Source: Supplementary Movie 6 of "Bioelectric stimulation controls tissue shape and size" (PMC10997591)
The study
The authors grow hollow, fluid-filled epithelial tissues in a gel, apply a direct-current electric field in a bioreactor while imaging them live, and use drugs to test which cell processes matter for any response.

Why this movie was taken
It tests the role of actomyosin contractility. A single MDCK-II (dog kidney) cyst, a one-cell-thick shell around a hollow lumen embedded in Geltrex, was treated with 100 µM blebbistatin, a myosin inhibitor, added 1 h before stimulation. Medium current is used (1.1 mA/mm², about 7.5 V/cm). The label "Field -->" marks stimulation; the anode is on the left and the cathode on the right. The "W1" in the label is not explained. Confocal, 40x. Left panel, green: membrane dye (MemGlow 488). Right panel, blue: nuclei (Hoechst 33342) of the same cyst. One frame every 2.5 min; the printed clock runs from 0 to 82 min. Scale bar 50 µm.

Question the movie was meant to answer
With myosin inhibited, do the size, shape or wall thickness of the cyst change during stimulation, and do the anode-facing and cathode-facing sides behave alike?

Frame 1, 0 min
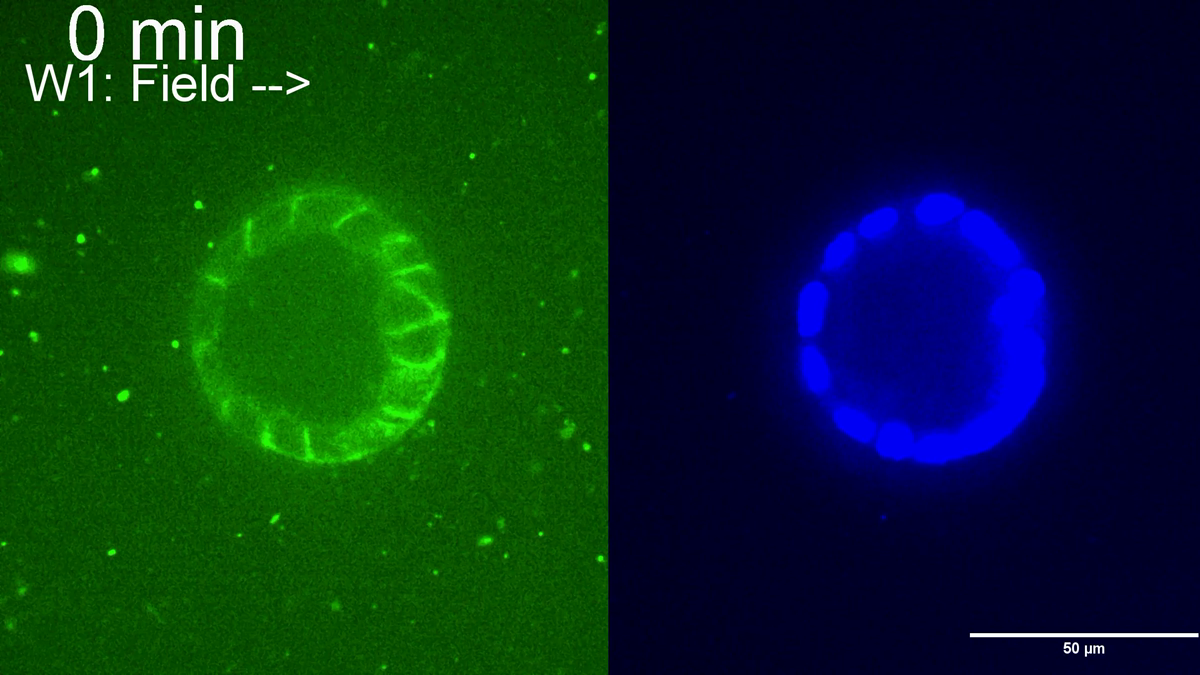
An MDCK cyst is a closed, pressurised epithelium: a single layer of kidney cells sealed by tight junctions, with apical faces toward the lumen and basal faces on the Geltrex. In MDCK cysts generally, transepithelial ion transport, notably chloride secretion, draws water into the lumen, and the resulting pressure is resisted by the elastic cell layer, the surrounding gel and actomyosin tension. Blebbistatin blocks myosin II's ATPase cycle, so that active tension should already be reduced here. The field adds a directional input, pushing ions across the resistive shell and affecting its two ends differently. The test is whether inflation or reshaping of the wall needs myosin contractility.

The cyst is intact despite an hour of drug, about 55–60 µm across, nearly round, with one open lumen and MemGlow-marked lateral membranes still separating neighbouring cells. It is already asymmetric: anode-facing cells are flat, roughly 6 µm tall, with nuclei spaced along the wall, whereas cathode-facing cells are about twice as tall, some wedge-shaped, with nuclei so crowded that they merge in the image. Since this is the first stimulated time point, the bias probably predates the field, so later thickening must be judged against this uneven baseline.

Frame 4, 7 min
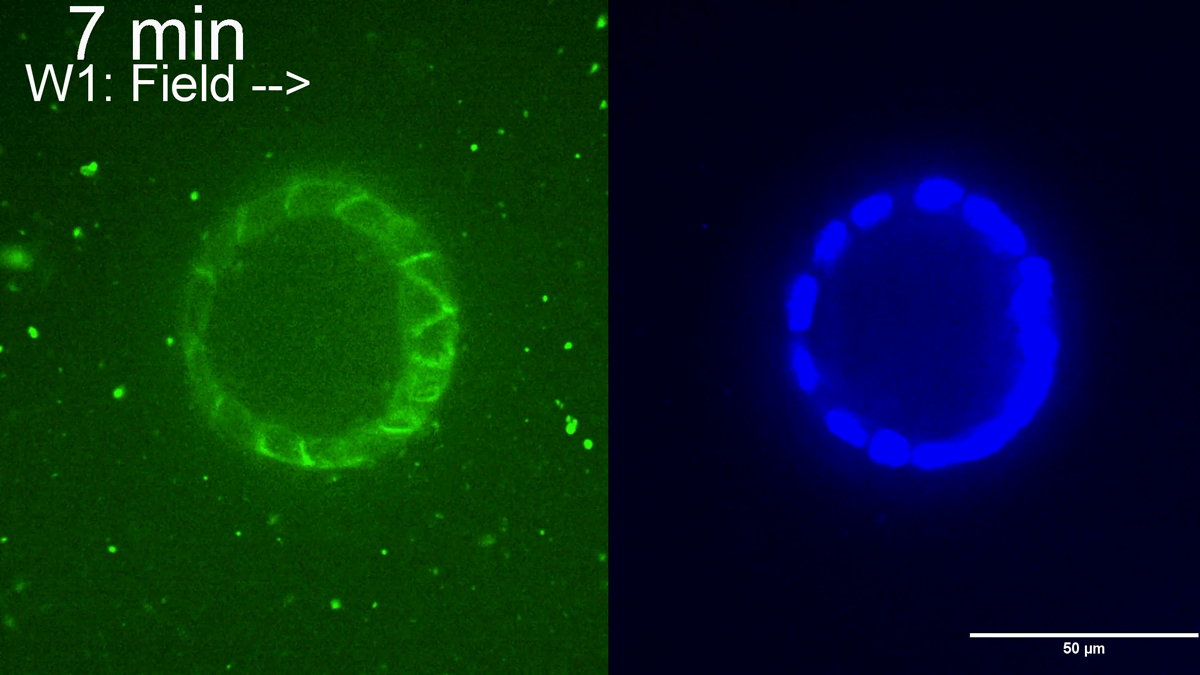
The cyst is inflating: the lumen is gaining fluid and the epithelium is stretching around it, which suggests that early swelling does not need full myosin II activity. Between 0 and 7 min the outer diameter grows by roughly 4 µm, while the lumen widens more, by about 6 µm. Wall area in section stays nearly constant, so lumen filling fits better than swelling of the cells themselves. Growth is already visible by 2 min and continues steadily, too fast for proliferation; the nuclei keep their order and simply move outward and apart.

Both ends move outward by similar amounts, about 2 µm each. The thick cathode-facing wall gives up most of the height, from about 13 to 10 µm, while the anode-facing wall thins only slightly. Cathode-facing cells remain taller, but their nuclei flatten into a smoother band, so the original bias has not deepened. Probably field-driven ion flux draws water in osmotically. Continued relaxation under blebbistatin could contribute, and without a pre-field recording the field's share cannot be separated here.

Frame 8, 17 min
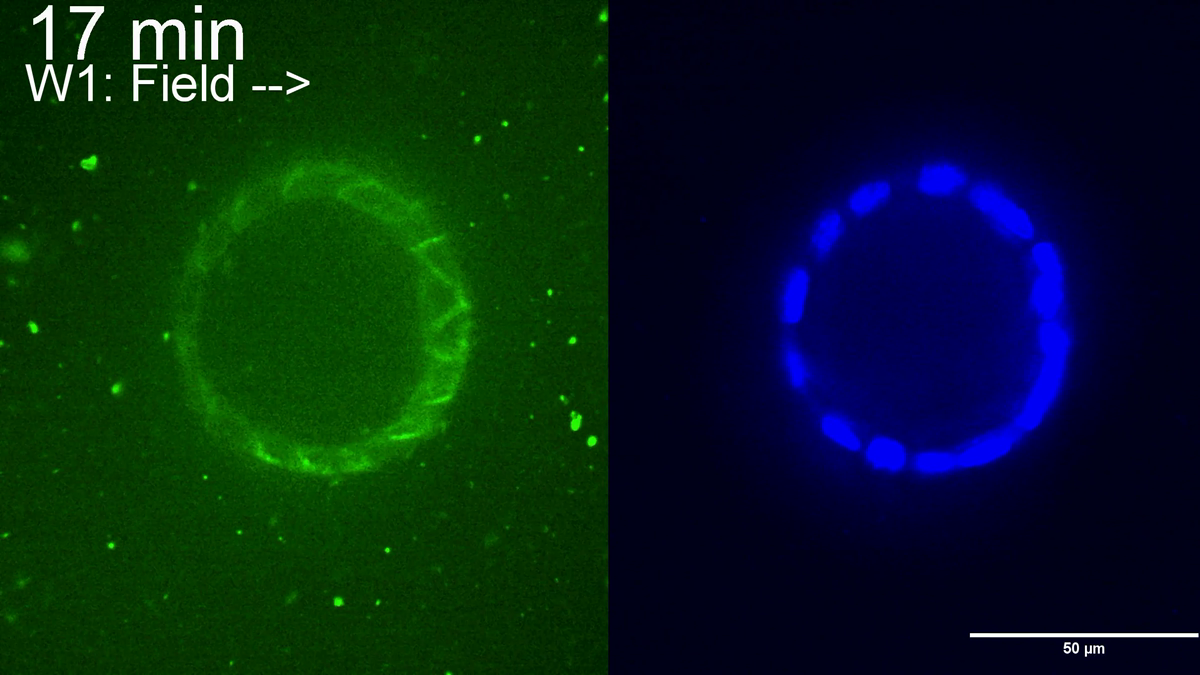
The cyst keeps inflating with myosin inhibited, its cells stretching into a thinner sheet as fluid enters the lumen. From 7 to 17 min the outer diameter grows another 4–5 µm and the lumen about 6–7 µm, while wall area in section stays nearly constant, again favouring water entry into the cavity over cell swelling. The steady pace, with no collapse, suggests that junctions still hold pressure.

Cathode-facing cells now visibly share the stretch: their wall thins slightly, their lateral membranes tilt, and the merged nuclear band narrows and begins to separate into individual nuclei. Anode-facing cells also flatten. The cathode end appears to move out further, but the gel itself slips slightly toward the cathode; allowing for that, the two ends advance by a similar 2–2.7 µm. The cathode-facing wall is not thickening, so the original bias is, if anything, easing. Particles in the gel just outside the cyst shift outward by roughly 1–1.5 µm, so the expanding cyst is probably pushing on its matrix. With active tension reduced, passive cell and gel elasticity probably provide much of the resistance.

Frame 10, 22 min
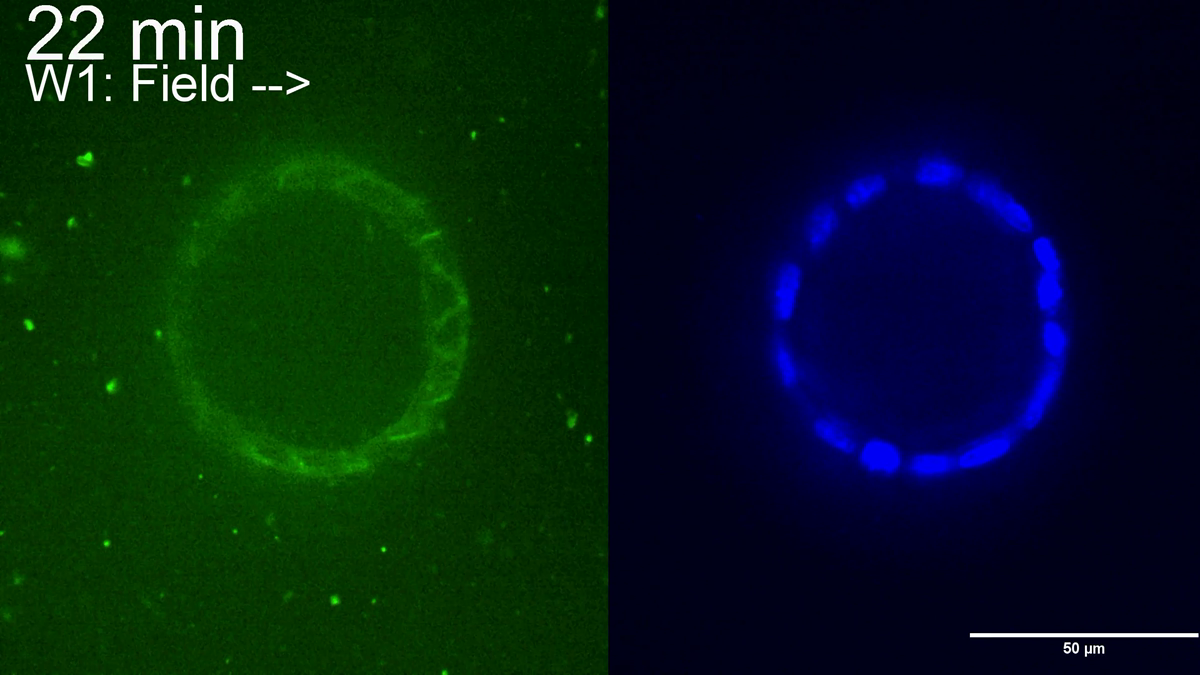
The epithelium keeps yielding to lumen filling at roughly its earlier pace, with no contractile recovery or collapse: the cyst gains about 2 µm in diameter over 5 min, while its shell stays closed and its nuclei keep their order.

The whole gel slips toward the anode by nearly 1 µm, which makes the anode end seem to do all the moving. After allowing for that, both ends still advance: the anode-facing wall by a little over 1 µm and the cathode-facing wall by about 0.5–1 µm. The difference is too small to show that one end yields more easily. The bead against the anode-facing wall moves nearly 1 µm beyond the general drift, so this wall is pushing on its matrix.

Cathode-facing cells remain tall and wedge-shaped. Their nuclei now look separate and their wall looks thinner, but both dyes have dimmed across the cyst and the gel on the cathode side has darkened most. The nuclear centres there have barely spread, so the separation I read earlier as stretching may be partly an effect of lower brightness.

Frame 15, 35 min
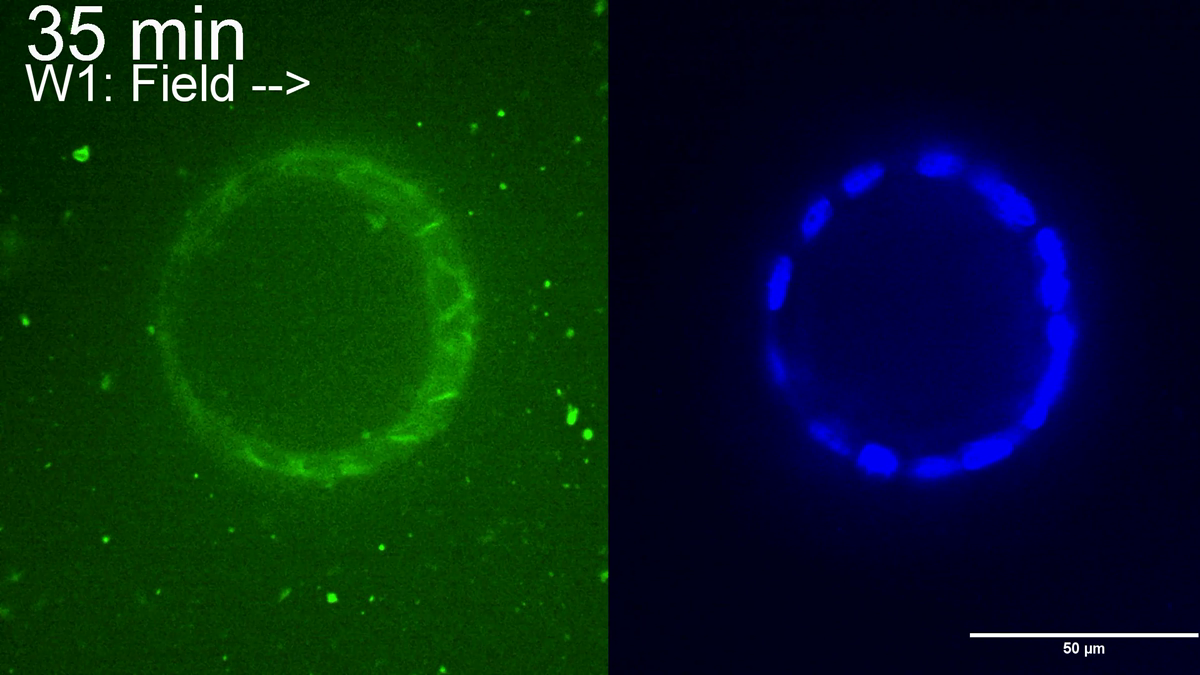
The epithelium is still yielding to lumen filling, but apparently more slowly: the cyst gains about 3 µm in diameter over 13 min, below its earlier pace of roughly 0.4 µm/min. Estimated as a sphere, its volume also rises more slowly than before, so geometry alone does not explain the change. Increasing passive resistance from the stretched cell layer and matrix, or weaker fluid entry, could.

Relative to the drifting gel, both ends move outward by roughly 1–2 µm. A bead touching the anode-facing wall moves with it, consistent with continued matrix displacement. The cathode-facing cells stay tall and wedge-shaped, about 9–10 µm, hardly thinner than at 17 min, while the anode-facing sheet thins to about 5 µm. The easing of the original bias therefore stops here, because the cathode-facing wall lags behind.

Cathode-facing nuclei merge again from 27 min as the signal brightens, while one anode-facing nucleus fades and different gel particles sharpen. A slight shift of optical section could therefore mimic part of the cathode-side fullness and outward step; active cell gathering there is not established. Two bright bodies also appear in the lumen beside the cathode-side flanks, at about 27 and 30 min, and may be shed material or structures entering focus.

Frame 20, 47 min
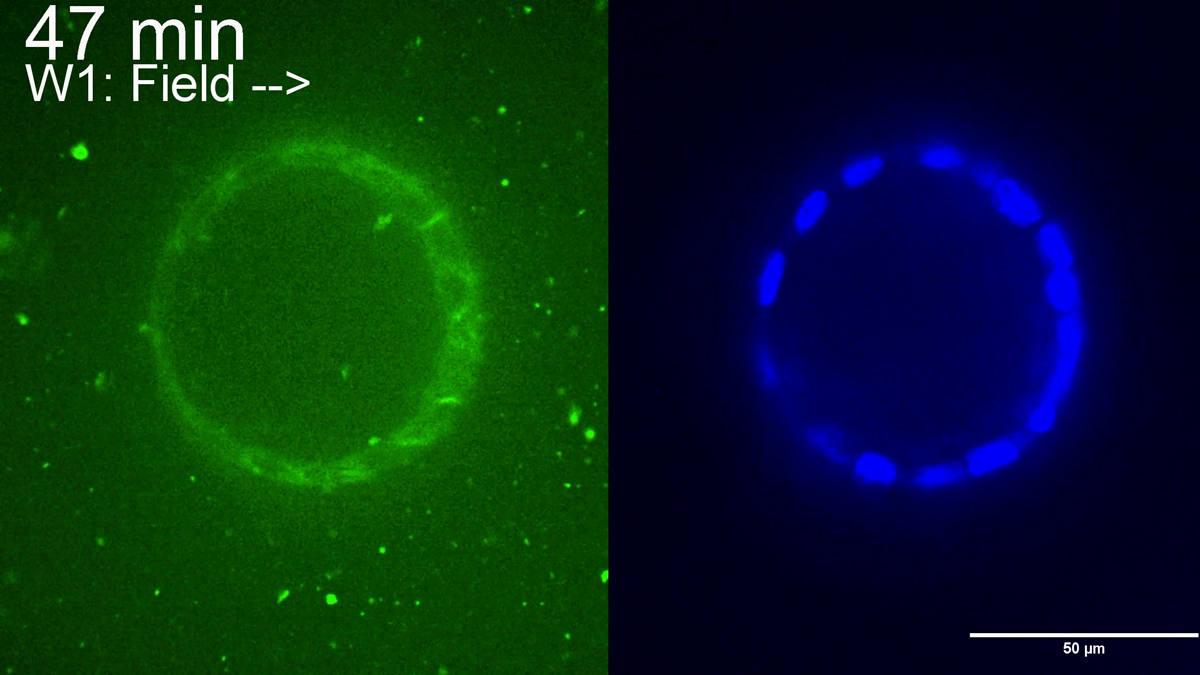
The epithelium keeps stretching around a filling lumen without full myosin II activity: the cyst gains about another 3 µm in diameter over 12 min. That roughly matches the slower pace of the last interval, so inflation has neither accelerated nor reached a plateau, and junctions are probably still holding back fluid leakage.

Expansion is close to isotropic, with anode- and cathode-facing nuclei each moving outward by about 1.5–2 µm and those on the flanks by a similar amount. Nuclear order is preserved, with no sign of cells migrating toward one end. Nearby gel particles move outward on both sides, usually less than the wall, so the cyst is still straining its matrix.

Cathode-facing cells remain tall, about 9 µm, with crowded nuclei, while the anode-facing sheet stays thin. Both ends therefore advance alike despite unequal thickness, so the thin cells do not visibly yield more easily than the tall ones. Dimming nuclei on the anode-facing flank are probably leaving the optical section, so local cell loss cannot be inferred.

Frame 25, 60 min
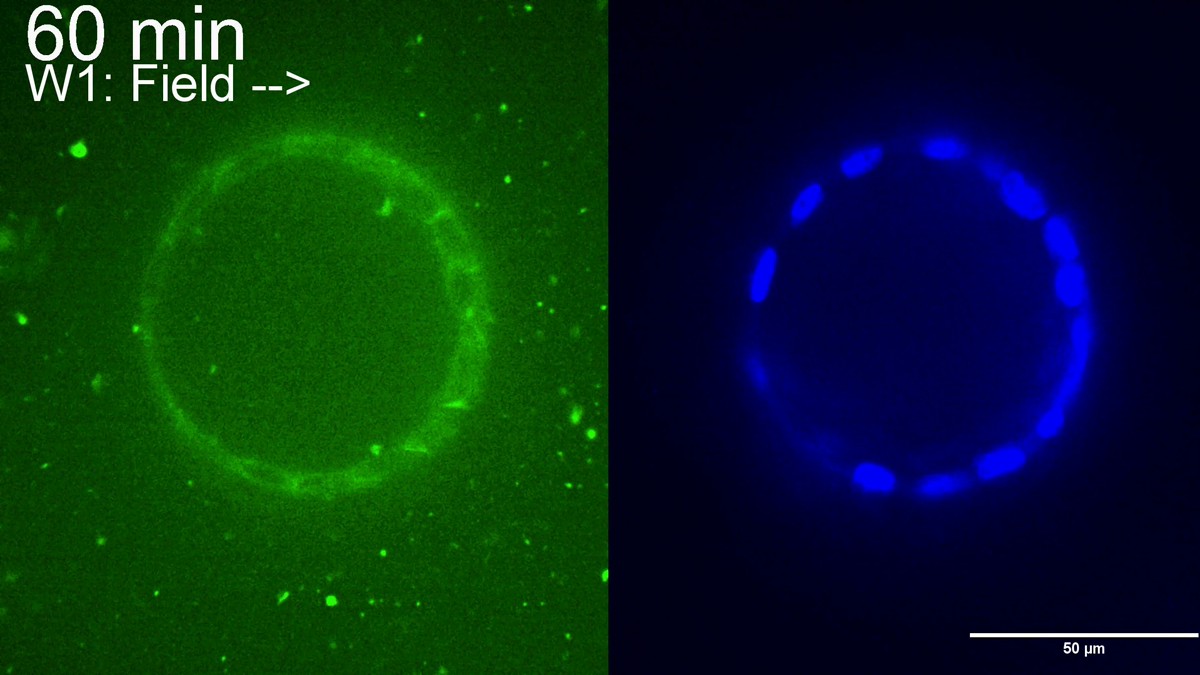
The cyst is still filling and stretching its epithelium without full myosin II activity: it gains about 4 µm in diameter over 12 min and is now roughly 78 µm across. That is slightly more than in the last interval, so the slowdown seen by 35 min has not become a plateau and has partly reversed. If growth out of plane is similar, the enclosed volume has more than doubled since 0 min, which implies sustained net fluid entry and junctions that still limit leakage.

Anode- and cathode-facing cells again advance alike, by about 1.5–2 µm each. Lateral membranes among the cathode-facing cells and neighbouring anode-side nuclei both separate by about 5–7%, close to the overall stretch. The crowded cathode-facing nuclear band thins from about 55 min and begins to resolve, probably through cell stretching, although some nuclei leaving focus could contribute. Those cells remain taller, but show no new thickening. The bead on the anode-facing wall moves outward with it while more distant particles barely move, so matrix strain is concentrated near the cyst.

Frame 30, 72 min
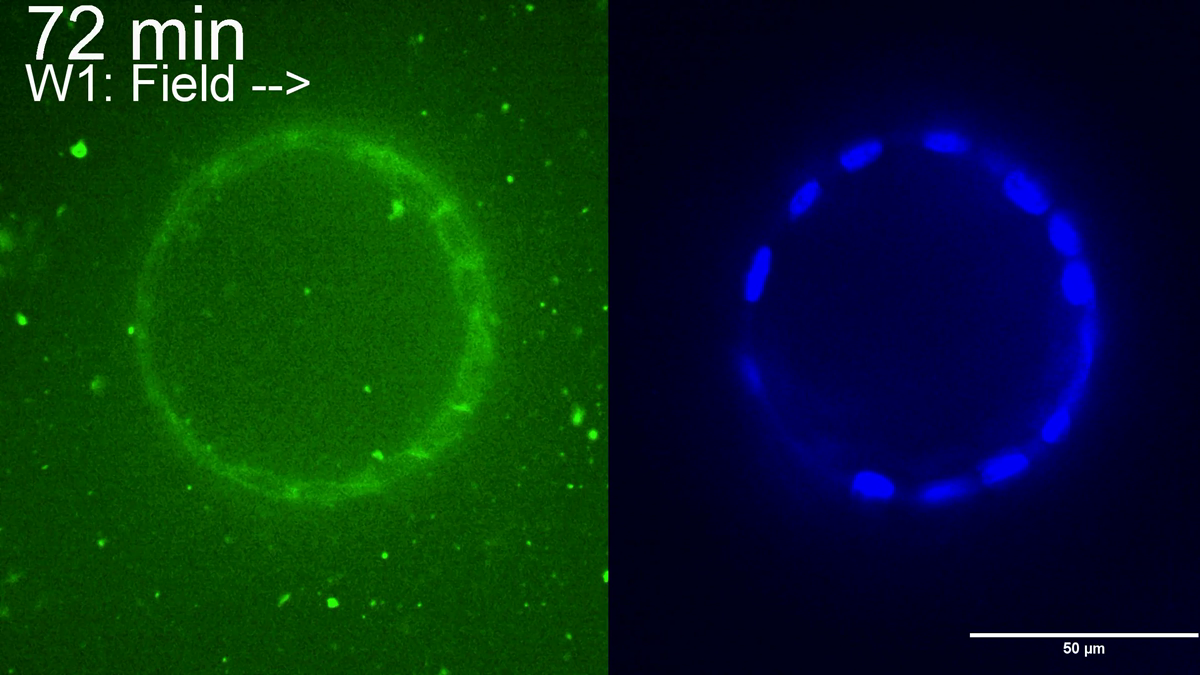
The epithelium is still stretching around a filling lumen with myosin inhibited: the cyst gains about another 2.5 µm in diameter over 12 min, reaching roughly 81 µm, with no plateau or collapse. A larger sphere needs more fluid for each micron of diameter, so if growth out of plane is similar, net volume entry is still around 2,000 µm³/min, perhaps two-thirds of the rate in the first minutes. Most of the slower widening now is therefore geometry, and fluid entry has eased only modestly.

Anode- and cathode-facing nuclei each move outward by about 1–1.5 µm, and the flanks do much the same once slight gel drift is allowed for. The bead on the anode-facing wall again follows it by about 1 µm. Cathode-facing cells remain taller than anode-facing ones, and their wall thins a little, to about 8 µm, rather than thickening; the nuclear band there dims and thins, through stretch or focal loss. So swelling continues without visible polarised remodelling, although this cyst alone cannot assign that to blebbistatin.

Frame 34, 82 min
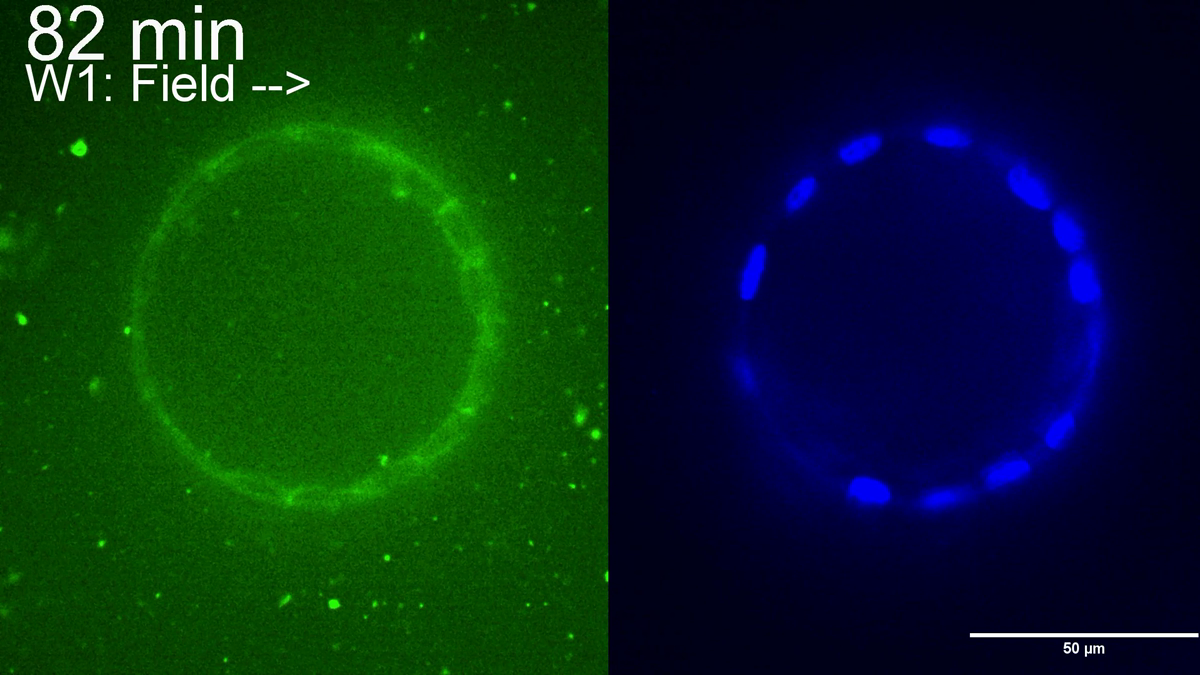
The cyst is still taking up fluid and stretching its epithelium as the recording ends. It gains another 2–2.5 µm or so in 10 min and reaches about 83 µm, with no plateau, rupture or contractile recovery. If growth out of plane is similar, enclosed volume has risen nearly threefold since 0 min, so the junctions have contained the rising volume even with full myosin activity blocked.

After allowing for gel drift, cathode- and anode-facing cells each move outward by about 1–1.5 µm, so neither end leads. The bead on the anode-facing wall again follows it. Lateral membranes and nuclei flanking the cathode pole separate by 3–5%, close to the overall stretch, so those cells are not gathering. Their wall thins further, to about 7 µm, but stays thicker than the anode-facing sheet at about 4 µm.

This cyst therefore swells and thins without visibly deepening its original asymmetry. Several untreated cysts in the same study build a thick cathode-facing wall instead. Probably fluid entry does not require full contractility, whereas polarised remodelling might; a blebbistatin-treated cyst without the field, and more cysts in each condition, are needed to test both.

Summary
An MDCK cyst is a sealed epithelial shell. Ion transport draws water into its lumen, while tight junctions, passive cell elasticity, the gel and actomyosin tension hold the pressure. Here myosin II is inhibited, and the cyst inflates from 0 to 82 min without plateau, collapse or rupture. Its outer diameter rises from about 59 to 83 µm and the lumen from about 38 to 71 µm. Whole-cyst volume rises nearly threefold and lumen volume about sixfold, assuming a sphere, so lumen filling accounts for most of the growth. Apparent wall area in section changes little, whereas a thinning shell of fixed volume should lose about a third. Blur of a thin curved wall probably explains this, but some cell swelling is not excluded.

Cathode-facing cells, already taller at 0 min, thin early, hold at about 9–10 µm through 35–47 min, then clearly thin by 82 min. Nuclei keep their order while flattening. Neighbouring nuclei near both ends spread apart about 1.4–1.6-fold, close to the overall stretch, so cells are not gathering at one end. Some nuclei probably leave the optical section.

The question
Size and wall thickness change strongly; shape hardly does. The cyst grows by about 40% in diameter and stays nearly round, a few per cent longer perpendicular to the field at both 0 and 82 min. The anode-facing wall thins from about 7 to 4 µm, the cathode-facing wall from about 13 to 6.5–7 µm. Both ends move outward by about 13 µm. The roughly twofold thickness difference eases by 17 min, returns by 47 min as cathode-side thinning lags, and is not clearly deepened overall.

The movie answers the descriptive question clearly for this cyst, within focus limits. Other movies of the study help with cause. An untreated cyst hardly grew during an hour without the field, then swelled while it was on (Supplementary Movie 3), so the field is probably the driver here too. Untreated cysts in Movies 2, 7 and 8 develop a much thicker cathode-facing wall, and in Movie 7 the thick side switches when the field reverses, whereas this cyst does not. That fits a need for myosin in polarised remodelling, but one already uneven cyst is weak evidence, and a blebbistatin cyst without the field is missing. Blebbistatin also precipitates above about 10 µM and is degraded by blue light [PMC4886532], so residual or recovering contractility cannot be excluded.

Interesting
1. Whole-cyst volume rises by about 2,400 µm³/min on average: near 3,000 at first, dipping to about 1,700 at 22–35 min, then mostly 2,000–2,700, although surface area doubles. Fluid entry may be set by transport per cell rather than by area. Low confidence, since volume comes from one section and the dip coincides with a change in brightness and focus. Test with 3D imaging, chloride-channel or Na⁺/K⁺-ATPase inhibitors, and switching the field off.

2. Apical area must rise more than threefold and basal area about twofold, while lateral membranes shorten and lose contrast (17–82 min). Cells may recruit lateral or stored membrane to the apical face while junctions lengthen without major leaks. The geometry is fairly secure, the membrane source a guess. Test with apical and ZO-1 reporters, dextran leakage and exocytosis inhibitors.

3. Two bright bodies in the membrane-dye channel appear in the lumen beside the cathode-side flanks, the lower by about 27 min and the upper by 30 min, and move outward with the wall to 82 min. They could be apical protrusions, extruded material, structures entering focus, or drug precipitate, since blebbistatin aggregates fluoresce strongly [PMC4886532]. Low confidence. Test with z-stacks, podocalyxin, a death marker and a non-fluorescent inhibitor.

